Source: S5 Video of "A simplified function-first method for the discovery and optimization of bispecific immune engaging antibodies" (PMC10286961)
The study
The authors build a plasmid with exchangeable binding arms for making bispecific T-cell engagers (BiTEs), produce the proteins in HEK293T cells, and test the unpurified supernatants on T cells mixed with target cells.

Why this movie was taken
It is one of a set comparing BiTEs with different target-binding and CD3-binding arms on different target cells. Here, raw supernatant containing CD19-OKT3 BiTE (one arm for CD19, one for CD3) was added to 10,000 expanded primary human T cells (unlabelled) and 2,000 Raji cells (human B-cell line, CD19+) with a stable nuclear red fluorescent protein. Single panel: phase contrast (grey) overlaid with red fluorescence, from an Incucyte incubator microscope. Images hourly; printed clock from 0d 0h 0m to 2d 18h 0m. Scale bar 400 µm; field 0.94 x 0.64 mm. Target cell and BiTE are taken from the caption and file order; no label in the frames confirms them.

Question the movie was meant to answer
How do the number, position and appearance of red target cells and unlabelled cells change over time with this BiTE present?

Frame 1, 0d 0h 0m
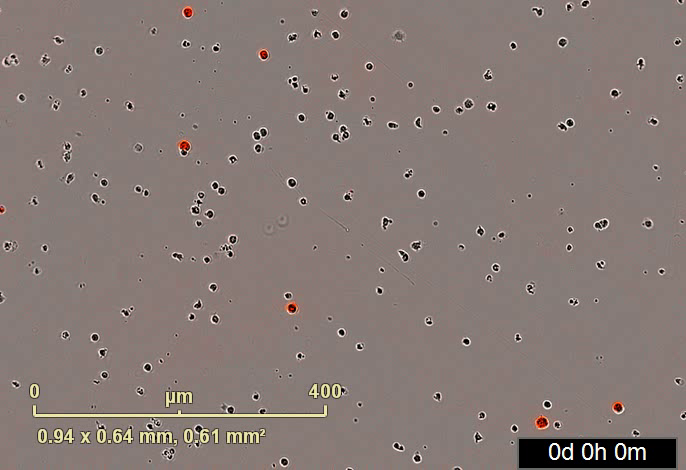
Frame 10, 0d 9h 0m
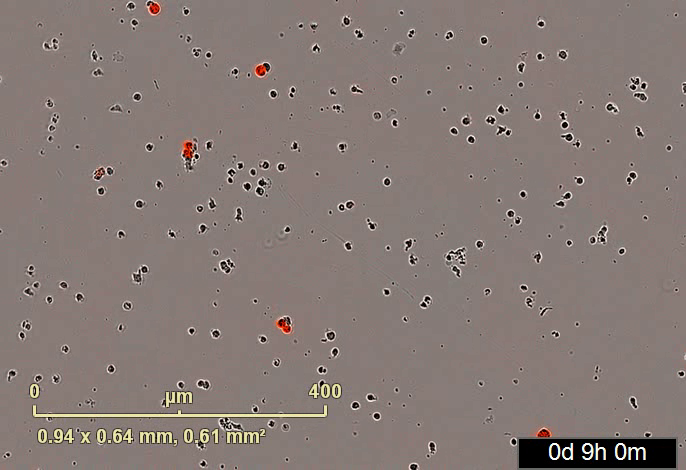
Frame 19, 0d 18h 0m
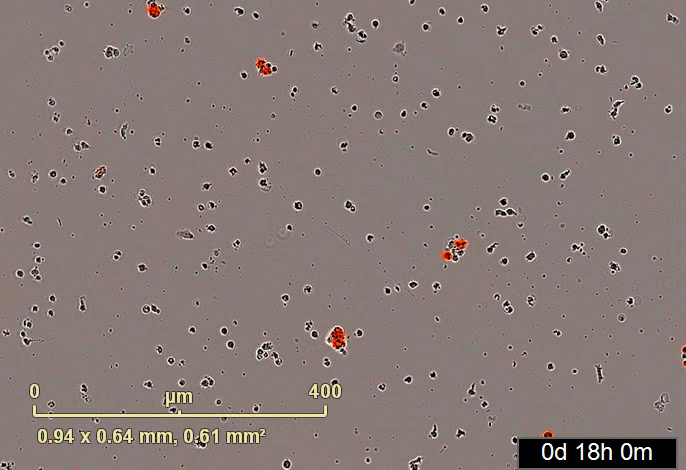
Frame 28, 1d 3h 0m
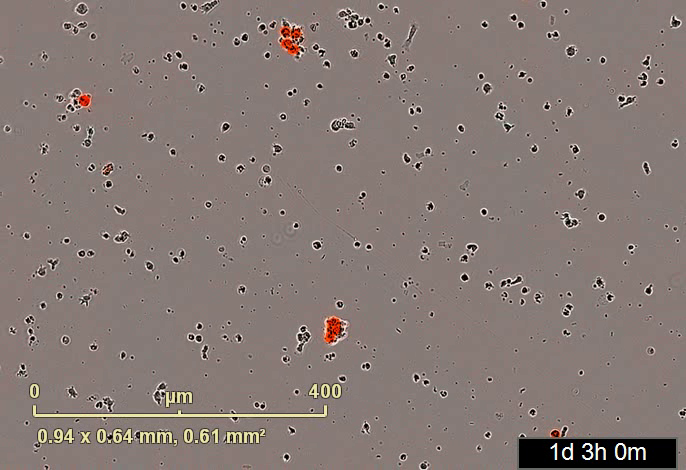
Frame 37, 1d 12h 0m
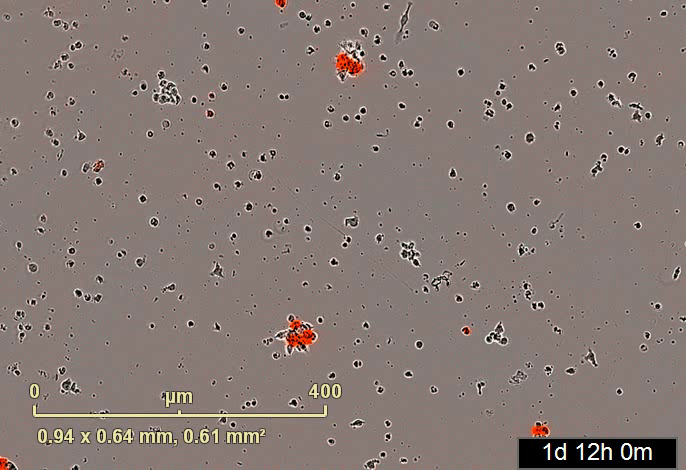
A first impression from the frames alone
Raji cells appear to divide while held by T cells, and T cells then lodge between the two daughters. Seen: at 5 h the lower Raji cell already has an unlabelled cell at its side. By 7 h there are two labelled bodies with unlabelled cells wedged between them, and this arrangement recurs through 24 h. The upper Raji cell shows a similar sequence by 11 h. Established: a lethal cytotoxic hit normally acts within hours. Inference: engaged targets may complete mitosis under BiTE contact, and one T cell may hold both daughters. The lower pair then shows only two bodies until about 25 h and three by 32-33 h, so the next division may be slow. Joining of separate Raji cells is not excluded.

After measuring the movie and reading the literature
Two lymphoma cells divide among engaged T cells
With a CD19-CD3 engager present, 2 of the 7 red lymphoma cells visible at the start very probably divided, one of them after hours of visible contact with an unlabelled cell, and unlabelled cells then sat between the two bodies, though they did the same in a pair formed by joining.

Some tests this claim needs cannot be done here. Hourly single-colour images cannot show mitosis directly, T-cell identity, granule release, or whether one T cell stays. There is one field with this engager. The one available test of sister-specific lodging went against it.

What is seen: of 7 red Raji objects at the start, 2 became two bodies. The upper one was alone until 4 h, carried an unlabelled cell in 5 of 5 frames from 5 to 9 h, and was two bodies at 10 h. Its red signal had about doubled before the split, and the halves were nearly equal with no further jump. No visible red cell was near enough or went missing, although the top edge is close enough that an unseen arrival is possible. The lower cell split at 6 h; its red signal rose 40% across the split, and earlier T-cell contact is uncertain because the dark lobe at 5 h may be Raji. Control Raji divide through the same steps. So prior contact is clear in 1 of 2 divisions.

The reader's worry about joining was sound: a third Raji cell gained its second body that way, and clusters later merged.

Contact around division is not special to the engager. S6 and S7 show T cells touching Raji before division and at the daughters' cleft, and a general contact score hardly separates S7 from this movie. Position does differ. Unlabelled cells filled the space between paired bodies in 16 of 32 doublet frames, against 1-3% of 370 in three controls, with equal cell density. But 10 of the 16 come from one cluster, the upper sisters give 2 of 7, and the joined pair gives 4 of 8. With two usable tracks, one barely above the best control (7.5 against 6.7), this supports packing of T cells between neighbouring Raji in this field, not a special event between sisters. That the engager causes it is inference.

The slow next division is unsupported: a third body by about 27-28 h, slower than two S6 cells by eye but close to S7 doubling.

The paper calls the movie immediate killing, yet its curves show Raji rising several fold with this engager, and the reply dates killing from 24 h. The nearest paper opened, PMC8410835, already shows targets outliving T-cell contacts. What remains new is small: one Raji division after hours of visible contact, and T cells between Raji bodies in one well. I found neither in print, in a limited search.

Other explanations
1. Separate Raji cells joined: about 7% upper, 13% lower. FOR: joining occurs in this field (frames 9-10 and about frame 21); one cluster moved about 145 um in an hour, and the upper cell lies only about 96 um from the top edge, so an unseen arrival is possible; the lower red sum rose 40% across its split. AGAINST: no visible donor disappears; the upper sum doubled while still single and did not jump at the split.
2. Ordinary Raji division with chance, engager-independent contact: about 40% for the whole pattern. FOR: S6 and S7 show T-cell contact before division and T cells at the daughters' cleft; a general contact score hardly separates the main movie from S7. AGAINST: control daughters stay side by side and cells rarely enter between them.
3. General packing in T-cell/Raji clumps rather than lodging between sisters: about 70%, compatible with the best explanation. FOR: joined pair 4 of 8 frames positive.
4. Apoptotic fragmentation: about 2%. AGAINST: equal round bodies, rising red, many hours of survival.
5. T cells attached only after division: not excluded for the lower cell (about 40%); against it for the upper cell is visible contact in 5 of 5 hourly frames before the split.
6. Next division slowed: not supported. One cluster, about 21-22 h to a third body, against roughly 15-18 h in two S6 cells by eye and about 20.6 h area doubling in S7. The S6 comparison leans towards slower, but one cluster cannot show it and joining could supply the third body.

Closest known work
NEAREST: PMC8410835 (passages opened). Time-lapse of cytotoxic T cells: B lymphoma killing is yes/no, solid tumour cells often survive single contacts with reversible damage; contacts last minutes to hours, and death follows first binding by 1.8 +/- 1.5 h. Same: targets can outlive contacts. Differs: antigen-specific T cells, no engager; passages read do not describe division under contact or T cells between daughters. LEFT AS NEW: one Raji cell dividing after about 5 h of visible contact in an engager well, and T cells between Raji bodies in one field.
PMC11721525 (passages opened): CAR T cells, some with Raji targets; long contacts with limited early killing and cooperative killing. No target division in passages read.
PMC10384826 (passages opened): target growth and killing modelled together, with non-lytic growth suppression; bulk counts, not single cells.
PMC4011687 (passages opened): T cells and skin cells by time-lapse, slow killing, division a rare event.
PMC9433104 and PMC4820656: search openings only, not opened.

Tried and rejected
General contact score: did not separate the main movie from S7 (frames 1-5: 15% main, 36% S7; 6-11: 55% and 49%; 12-19: 43% and 46%), so contact alone is not engager-specific. Red sum as sole test for division: it also rose in a control division. Automatic tracking jumped to other objects (upper after frame 28, third after frame 10); those later values were not used. Slow second division: unsupported. Sister-specific lodging: not supported, joined pair 4 of 8 frames against upper sisters 2 of 7. Whole-field red area: not used, since clusters move in and out of view.

